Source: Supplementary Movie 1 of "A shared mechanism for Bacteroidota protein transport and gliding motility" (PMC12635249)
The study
The authors work on gliding motility and Type 9 protein secretion in Bacteroidota. In Flavobacterium johnsoniae they alter individual cysteines in proteins of these systems and follow single labelled molecules in live cells. SprB is a gliding adhesin; SprF is the outer membrane protein that carries it and anchors it to the cell surface.

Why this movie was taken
It compares SprB mobility in cells with mutations in sprF. The paper's matching figure covers wild type, substitutions of the periplasmic tail cysteines Cys324 and Cys326 (singly or together) and an sprF deletion. The clips probably play one after another; their order is not known from the text. Bright spots are HaloTag-SprB sparsely labelled with JFX650 dye; cell outlines are not marked. Cells are immobilised on agarose. Raw epifluorescence, continuous 30 ms exposure, 33 fps, real-time playback. One square field at a time, 32.7 x 32.7 µm; no scale bar or clock in the frames seen.

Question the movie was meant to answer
How do single SprB molecules behave over time in each sprF background, and do the backgrounds differ?

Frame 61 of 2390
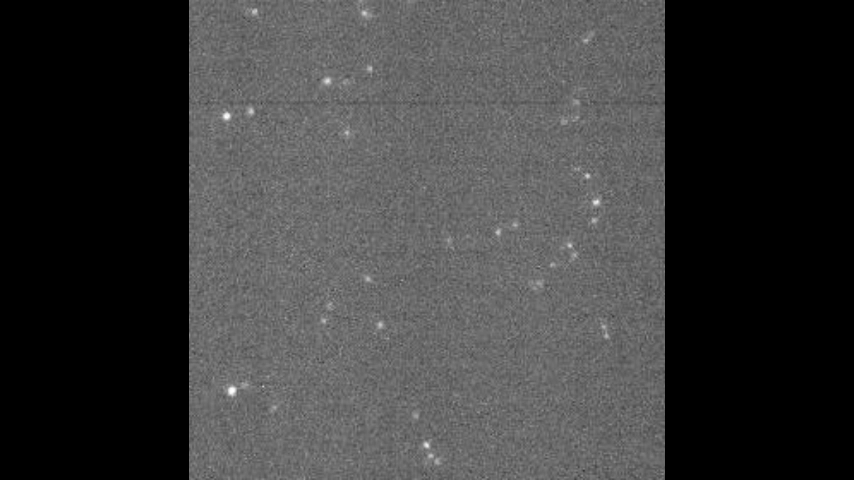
Flavobacterium johnsoniae glides by moving SprB, a very large adhesin, along its surface. The Type 9 system secretes SprB, and SprF holds it at the outer membrane. Earlier work indicates that proton-driven GldL-GldM motors in the inner membrane power this movement, carrying SprB around a closed helical loop from pole to pole (PMC10202324); an adhesin gripping a surface then pushes the cell forward. SprF is therefore placed to connect SprB outside with the drive in the periplasm, and its tail cysteines, Cys324 and Cys326, could be part of that connection. The opening title card names only halo-sprB, with no sprF allele, so these cells carry unaltered SprF and set the baseline: coupled SprB should make long directed runs, whereas uncoupled SprB should stall, diffuse or leave the cell.

Here about thirty discrete SprB foci are present. Several lie in pairs or short rows about 1 µm apart, probably molecules sharing one unseen rod-shaped cell. Most are dim, as expected of one or a few dyes; the few brightest probably carry several SprB molecules. A motor-driven molecule would travel only about 60 nm in one exposure, so compact foci fit either propelled or stationary SprB. SprB is therefore detectable on the reference cells, but this single frame does not reveal its mobility.

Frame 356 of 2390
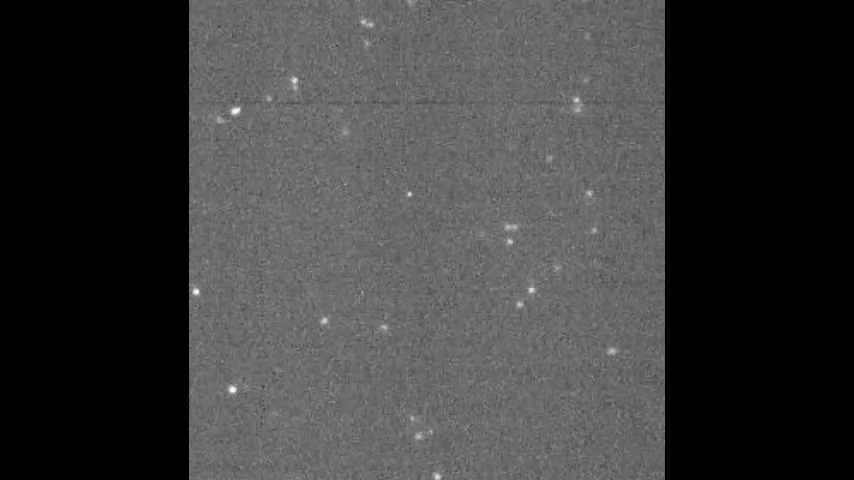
SprB circulates on most cells with intact SprF. Over about 9 s its foci run back and forth along about a dozen fixed, rod-shaped tracts, each the surface of an unseen, immobilised cell. Most molecules travel at about 2 µm/s and keep their heading until they reach a tract end, where they turn; diffusion would reverse them at random. Several SprB molecules on one cell pass each other in opposite directions, as adhesins on the two strands of a closed loop would. A lone focus in the lower middle of the field shows this most cleanly: it crosses a 4.9 µm path in about 2.2 s, turns, and repeats without a pause, swinging about 0.3 µm to either side as it goes. That weave is what winding around a cylindrical cell looks like from above, and it matches the helical track proposed from earlier work. SprF therefore couples SprB to the drive here.

Not all SprB moves: the brightest focus and a few dim ones barely shift, perhaps an aggregate, a stalled adhesin or stuck label. Other foci appear or vanish, through bleaching, defocus around the cell, or release.

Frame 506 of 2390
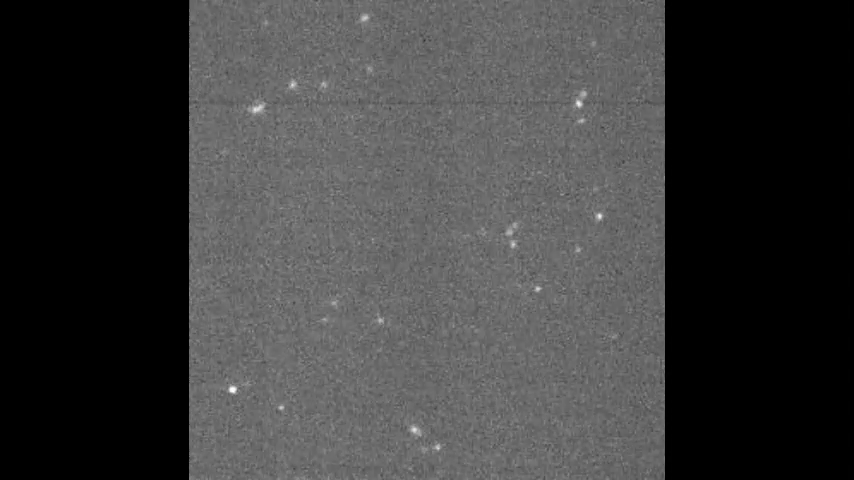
SprB keeps making long directed runs here, turning back at the ends of its paths, as expected if intact SprF couples it to the motors. The clearest case is again the lone focus in the lower middle of the field: it travels to one end of an oblique path, reverses, runs about 4.9 µm to the other end in roughly 2.2 s, then turns back. Its speed stays near 2.2 µm/s from one crossing to the next, whereas diffusion should give irregular steps and frequent reversals. In the upper-left tract, bright SprB foci make a comparable run of more than 3 µm before turning back. Earlier work describes a closed helical track, and the runner swings from side to side as it travels, so these turns are probably molecules rounding the poles rather than motors switching direction.

The brightest focus stays fixed, so it is probably not engaged by a motor. Such stalled SprB is the exception on these cells.

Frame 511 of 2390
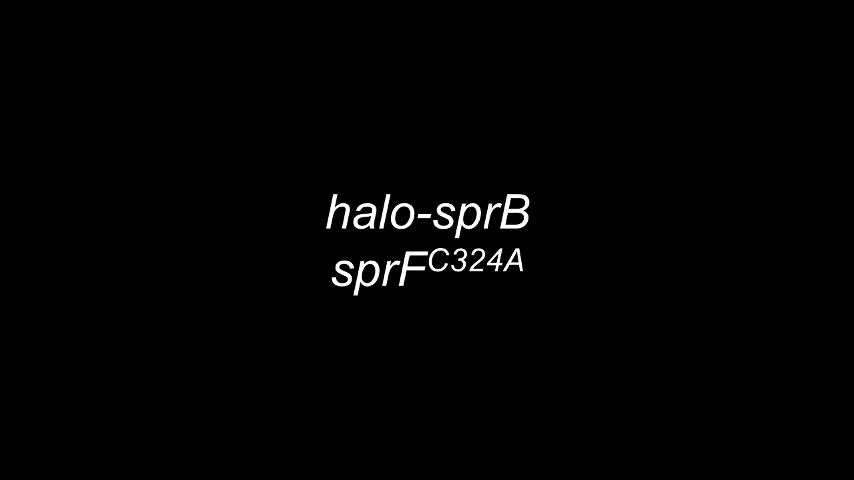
The first population's SprB was still on its fixed tracts when the clip ended. In the last instants most foci shifted only slightly and the brightest stayed put, too short a stretch to add to the case for propulsion. The title card now introduces halo-sprB in the sprF C324A background, whereas the cells just seen were labelled halo-sprB alone. Their long runs and turns are therefore the baseline for an adhesin coupled through intact SprF.

C324A replaces one tail cysteine with alanine, removing its thiol while leaving Cys326 in place. If Cys324 forms a disulfide, with Cys326 or with a periplasmic partner, losing it could break the link to the drive while SprF still holds SprB in the membrane; SprB would then stay on cells but lose directed runs. If Cys326 can substitute, or the thiol is dispensable, runs near 2 µm/s should persist. No mutant cells are visible yet.

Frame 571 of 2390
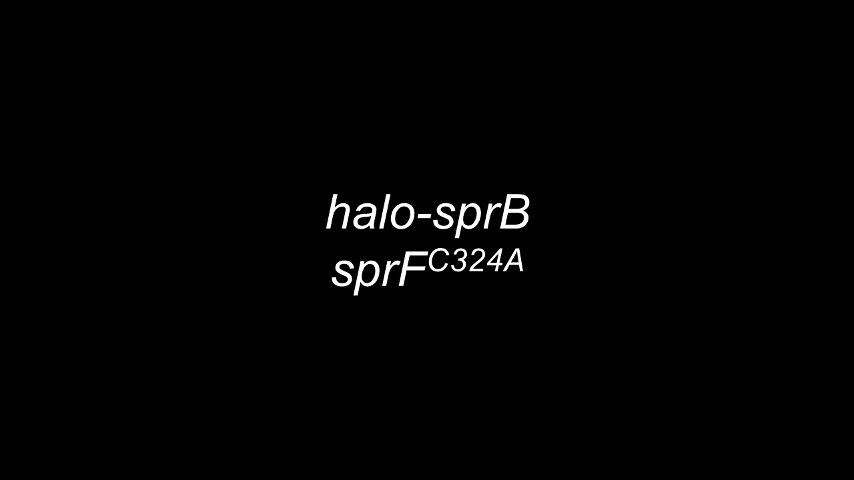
No C324A cells have been shown yet: the strain label stays up throughout this interval, so nothing new can be said about how SprB behaves when SprF lacks the Cys324 thiol. The absence of foci here belongs to the title card and is not evidence that the mutant fails to secrete or retain SprB.

The comparison therefore still rests on the first population, with intact SprF, where SprB ran several micrometres at about 2 µm/s and turned at the ends of its path. When the mutant cells appear, two readings should be kept apart: whether foci are present on cell-shaped tracts, which reports secretion and anchoring by SprF, and whether those foci make sustained runs, which reports coupling to the motors.

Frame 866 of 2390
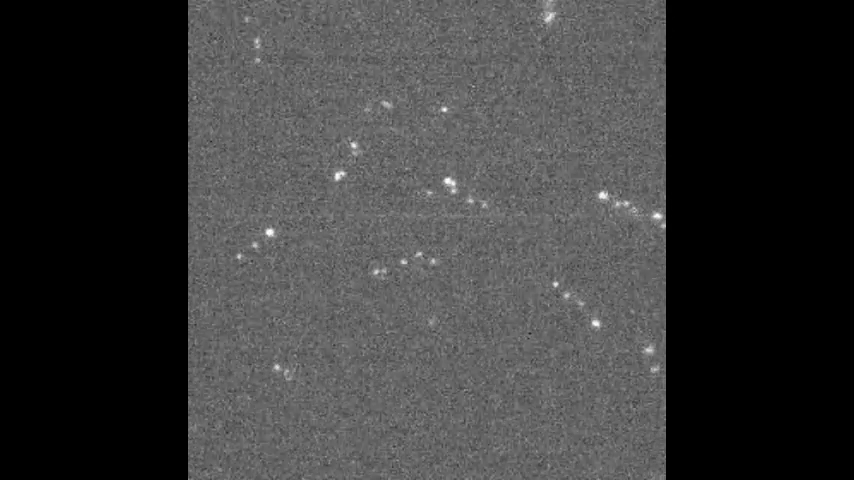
SprF C324A still displays SprB on the cell surface, but most of it is stalled, while a few molecules keep running at full speed. About forty-five foci lie largely in rows a few micrometres long, so secretion and anchoring persist. Over nearly 9 s, most keep the same position; the bright cluster in the central row, the solitary bright focus at the left and the middle of the curved row barely shift. Freely diffusing or circulating adhesins would not hold their places.

Three cells each carry a SprB molecule that still shuttles from end to end throughout the interval. The lone focus below the curved row crosses about 3.7 µm at 2.0-2.3 µm/s. In the upper-left row one molecule crosses about 5 µm at about 2 µm/s, and in the curved row a dim one crosses about 6 µm at about 3 µm/s. The last two pass stalled SprB along the same row, probably on the same cell, without moving it. The drive therefore still works beside stalled adhesins, so losing the Cys324 thiol probably impairs each SprB molecule's coupling to it rather than stopping the motors. Whether the unpaired Cys326 contributes is open.

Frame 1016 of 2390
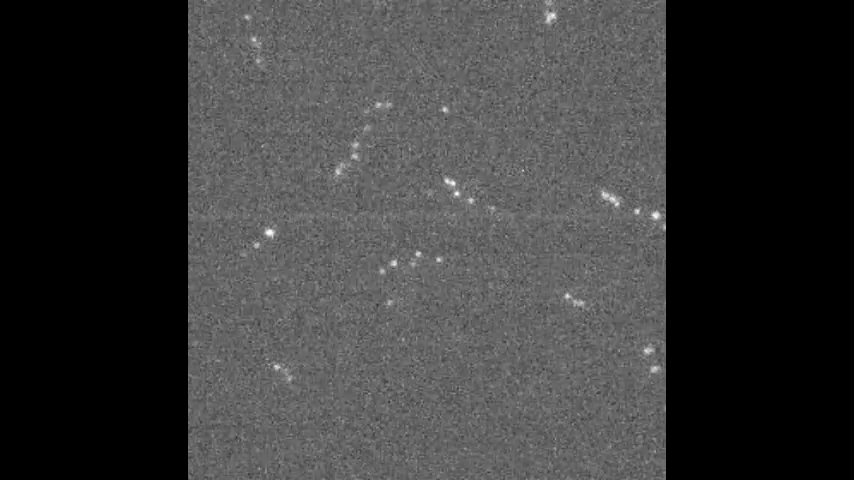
SprF C324A leaves SprB split between a stalled majority and a small propelled fraction, and the same three molecules are still shuttling. The lone SprB focus below the curved row runs about 3.7 µm along its oblique path, turns, returns, then sets off again, all in 4.5 s, at about 2.2-2.6 µm/s. It swings to opposite sides on the way out and on the way back and looks dimmer on the return, as a molecule following a closed helix over the near and then the far side of the cell would. The molecules in the upper-left and curved rows also complete end-to-end crossings, passing stalled neighbours. Once engaged, SprB on C324A thus circulates much as it does with intact SprF, and it stays engaged for many seconds.

Most other SprB hardly travels. The central cluster and bright left focus stay put, while the far end of the central row creeps only about 0.6 µm. A stationary bright focus at the right dims in place and then vanishes, more like bleaching than movement. Losing the Cys324 thiol thus probably makes engagement with the drive rare rather than short-lived or impossible.

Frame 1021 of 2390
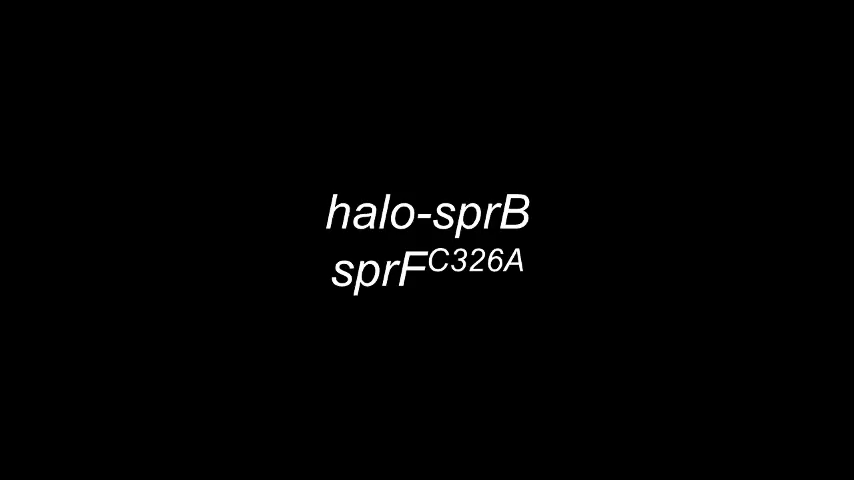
The C324A clip has ended with most SprB still held in rows on its cells, and the title card now introduces halo-sprB with SprF C326A. No C326A cells are visible yet, so the missing foci say nothing about SprB secretion or anchoring in this mutant.

C326A is the reciprocal test: it removes the other tail thiol and leaves Cys324 in place. If the two cysteines work only as a pair, for example by forming a disulfide with each other, C326A should also leave SprB mostly stalled, with rare runs. If Cys324 alone makes the important contact, perhaps with a periplasmic partner, runs near 2 µm/s should be common again. A third possibility is that C324A stalls SprB because the leftover Cys326 bonds wrongly; normal movement in C326A would fit that too, so the double substitution would be needed to separate these last two readings.

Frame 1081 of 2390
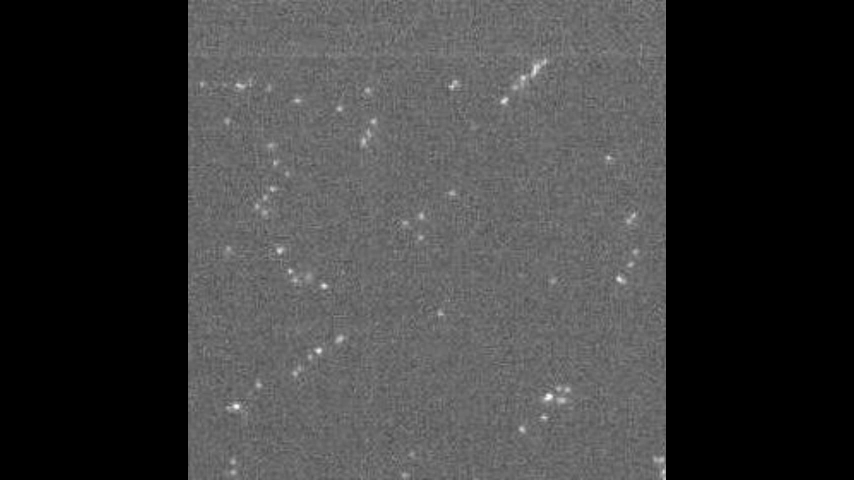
SprF C326A still places SprB on the cell surface, so losing this tail thiol does not abolish secretion or anchoring. More than fifty SprB foci are present. Several form rows, including one about 4 µm long at the upper right and similar oblique or curved rows elsewhere, as expected for adhesins retained along unseen rod-shaped cells. The greater number than in the C324A field is not evidence of better export, because cell density and dye labelling may differ.

This first view of the mutant says nothing yet about coupling to the drive: compact foci could be propelled or stalled SprB. The nearly continuous stretch in the upper-right row is probably several crowded molecules, although fast diffusion could also smear them together. The test is whether SprB in these rows now runs micrometres and circulates, as with intact SprF, or mostly holds its place, as in C324A.

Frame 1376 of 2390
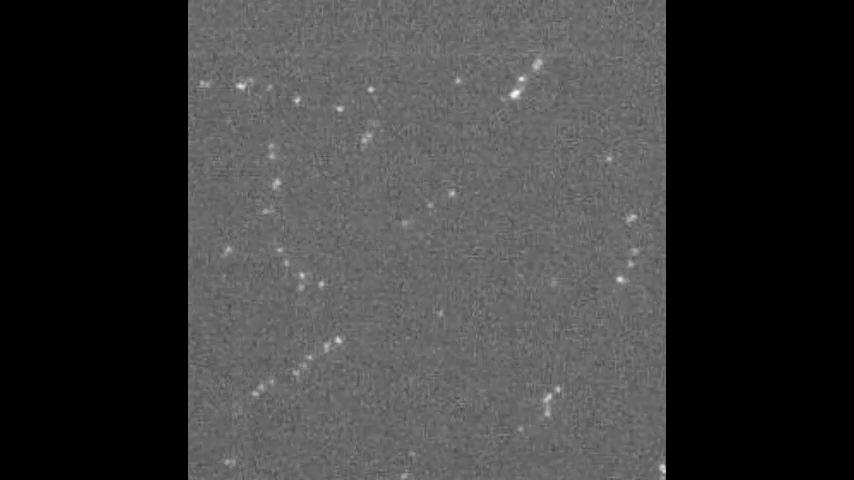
SprF C326A leaves most SprB stalled on the cell surface, much as C324A did, but stalled molecules can start to run. Over about 9 s, the curved row at the right keeps nearly all its foci in place, as do several solitary foci across the upper left and centre; circulating adhesins would not repeatedly return to the same positions.

The clearest mover is in the small row left of centre. One SprB molecule there rests at one end for about 3 s, then crosses the row of about 4 µm in 1.4 s, turns, crosses back and turns again, at roughly 2.5-3 µm/s, while several neighbours hold still; near the end of the interval it or another molecule makes a slower crossing of nearly 3 µm. Those are end-to-end runs at motor speed, so C326A still lets SprB engage the drive at times. Elsewhere SprB in the upper-right and lower-right groups and at one end of the long oblique row moves about 1-2 µm and stops, probably briefer engagements.

Cys324 alone therefore seems insufficient for reliable coupling, which favours the two thiols working as a pair, probably as a disulfide. Alternatively, either leftover thiol may bond wrongly, so the double substitution remains the key test.

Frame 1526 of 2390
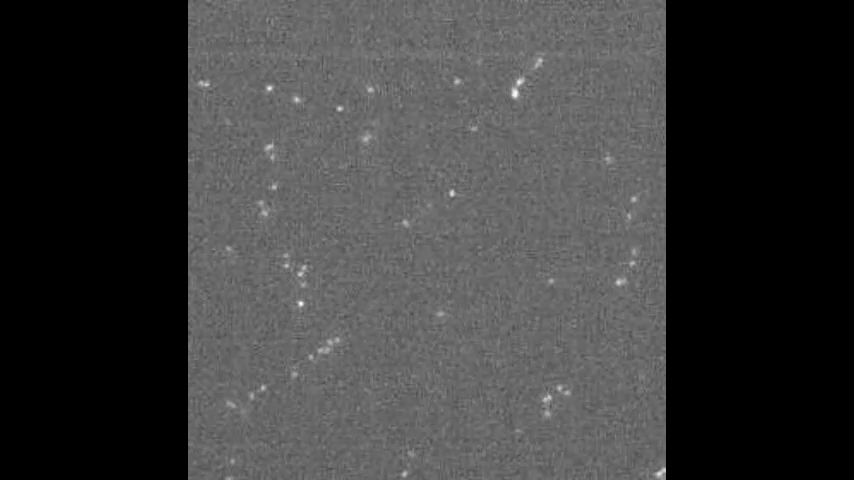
SprF C326A holds most SprB in place while a minority runs and parks again. Over 4.5 s, the scattered single foci across the upper left and centre, and the lower three in the right-hand curved row, keep their positions, so stable stalling remains the dominant state.

The small row left of centre again shows the fullest run. A SprB molecule reaches one end of the row, turns at once and heads back 2-3.5 µm within about 1 s, at about 3 µm/s, after which SprB in that row mostly sits still again. In the upper-left row another molecule holds, moves about 1.8 µm within 1.3 s and stops, and at the lower end of the long oblique row SprB advances about 1.3 µm at 2.2 µm/s while the upper end stays occupied. A bright focus also appears about 1 µm beyond the left-of-centre row and stays for the rest of the interval, but no approach is visible, so dye switching on is as likely as arrival.

Long straight moves at motor speed between pauses are hard to explain by confined diffusion. Losing Cys326 thus probably makes coupling intermittent: SprB can catch the drive, ride it up to a cell length, and drop off.

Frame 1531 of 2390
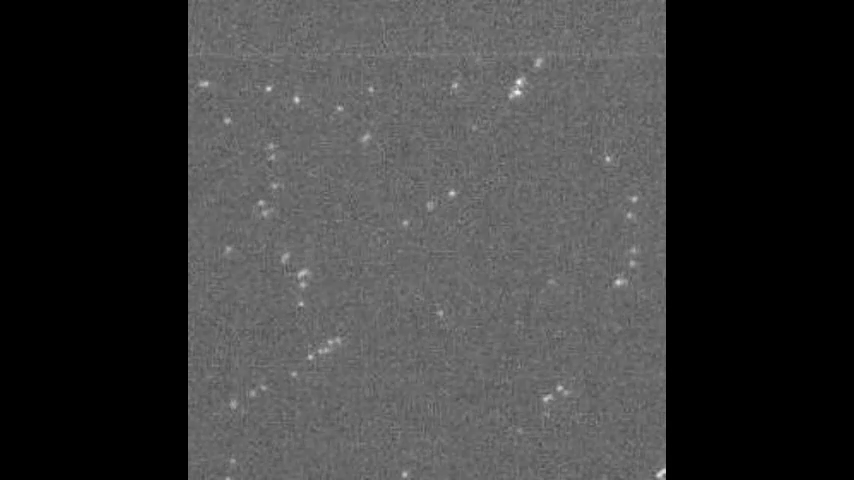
SprB does not visibly change its state in this C326A field: over about 0.15 s, nearly all foci hold their places in the rows and as solitary spots. This cannot add to the case for stalling, because even a motor-driven SprB at 2 µm/s would move only about 0.3 µm, little more than the uncertainty in locating such dim spots.

The main differences are in brightness. Two faint SprB foci, one at the far left and one between the two central foci, brighten in place, the lowest focus of the left-of-centre row dims in place, and the lowest focus of the lower-right cluster fades from view. Changes this brief at fixed positions are probably dye or detection fluctuations rather than SprB arriving at or leaving the surface. They also caution that a focus which appears without a visible path, unlike one followed along a run, may be blinking rather than travelling.

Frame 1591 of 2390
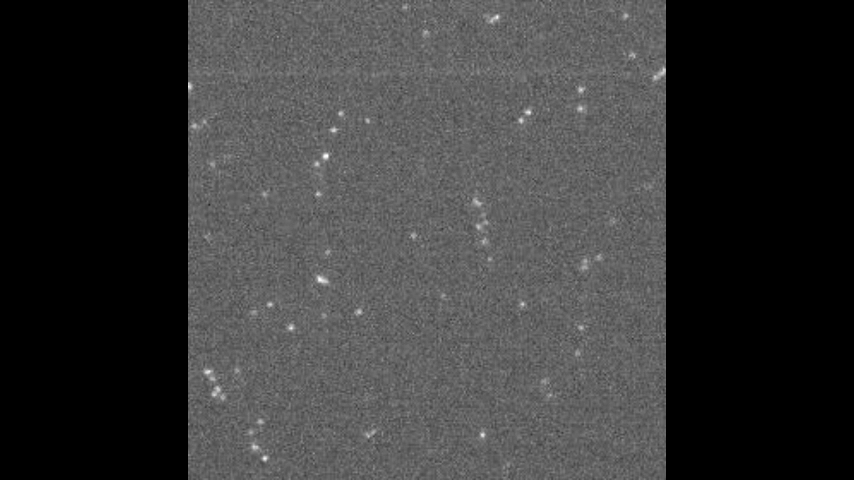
SprF lacking both tail thiols still displays SprB on the cell surface, so neither a Cys324-Cys326 disulfide nor either thiol alone is essential for secretion or anchoring. After the C326A clip ends and the sprF C324A,C326A label appears, the first view of the double mutant shows more than fifty SprB foci. Several form rows, including one about 4 µm long right of centre and others at the lower left, as expected for adhesins retained along unseen rod-shaped cells.

This single view says nothing yet about coupling to the drive, but it opens the test the single mutants needed. If a leftover thiol stalled SprB by bonding wrongly, removing both should restore runs near 2 µm/s. If normal coupling needs the pair itself, probably as a disulfide, most SprB should hold its place here too. Stalling would not prove a disulfide, because the alanines might disturb the tail in other ways.

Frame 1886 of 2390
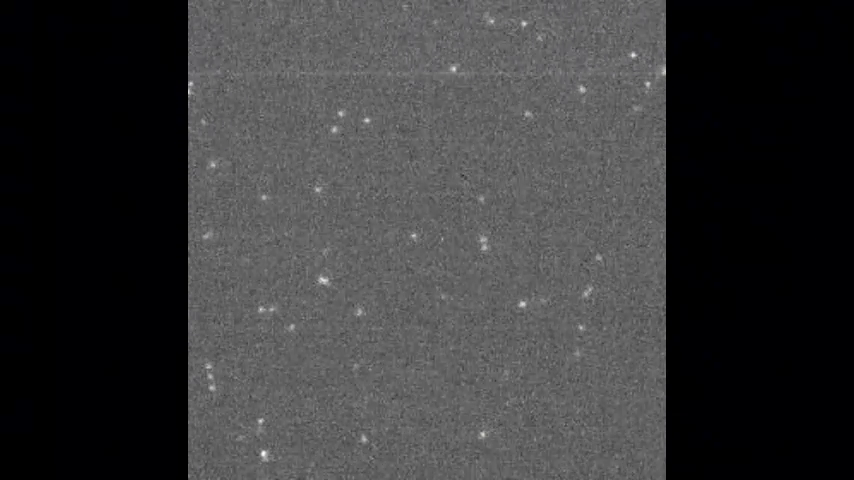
SprF lacking both tail thiols leaves most SprB stalled, so removing the second thiol does not rescue the drive. Over about 9 s, many SprB foci hold their places, including the brightest one left of centre, the lone focus near the bottom and several along the right. Another bright focus in the upper-left row stays fixed for about 7 s and then vanishes, probably by bleaching.

A few molecules still run. In the central row one SprB molecule travels about 3 µm straight along the cell in 2.2 s (1.4 µm/s), passing stalled neighbours to the row's end, then turns back and stops. In the lower-left row SprB shuttles over 3-4 µm several times during the first 6 s before the row falls still. Near the bottom left, a molecule runs beyond its row, parks for about 4 s, then works back in steps. Starting from rest, keeping a heading and stopping again fits intermittent engagement with a working drive better than confined diffusion.

Wrong bonding by a leftover thiol is unlikely to be the sole cause of stalling, since neither thiol remains. The result favours a need for both cysteines, probably as a disulfide, although alanine could disturb the tail otherwise.

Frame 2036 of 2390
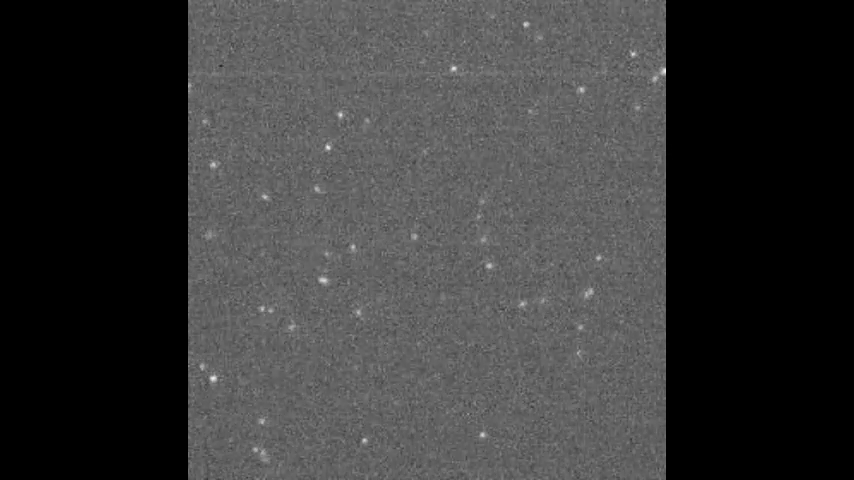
SprB in the double mutant stays mostly stalled, but a few molecules again hold, move and hold. Over 4.5 s, the brightest focus left of centre, the lone one near the bottom and most of those on the right keep their places. In the upper-left group, one SprB focus stays put for about 1.5 s, shifts about 1.2 µm along the line of its neighbours within about 0.5 s, then remains at the new site for at least 2.5 s. In the central row, the lowest focus likewise jumps about 1.3 µm within about 0.4 s and stops.

These speeds, about 2.5-3.5 µm/s, match motor-driven runs, so brief engagement followed by disengagement is likely. Unrestricted diffusion would not give such long pauses, although brief diffusion between binding sites could mimic a step this short. No end-to-end run appears in this interval, so SprF without its cysteine pair probably retains occasional, mostly short-lived access to the drive.

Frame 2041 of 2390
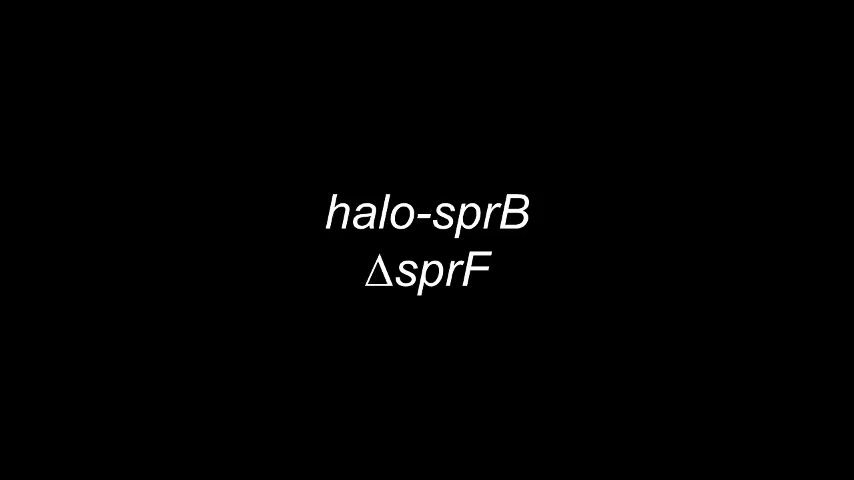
The double-mutant clip has ended with SprB still held on its cells at the last view, and the title card now introduces halo-sprB in the ΔsprF strain. No deletion cells are visible yet, so the missing foci say nothing about SprB.

The cysteine mutants kept SprF but altered its tail; this strain removes SprF altogether, and with it both anchoring and any link to the motors. Earlier work found that SprB depends on SprF for its secretion (PMC10202324), so surface foci should be scarce. If the runs in the cysteine mutants depended on SprF, they should disappear too. Foci that remain could be SprB trapped inside the cell or during export, or stuck dye, whereas rapidly blurring ones would suggest unanchored SprB.

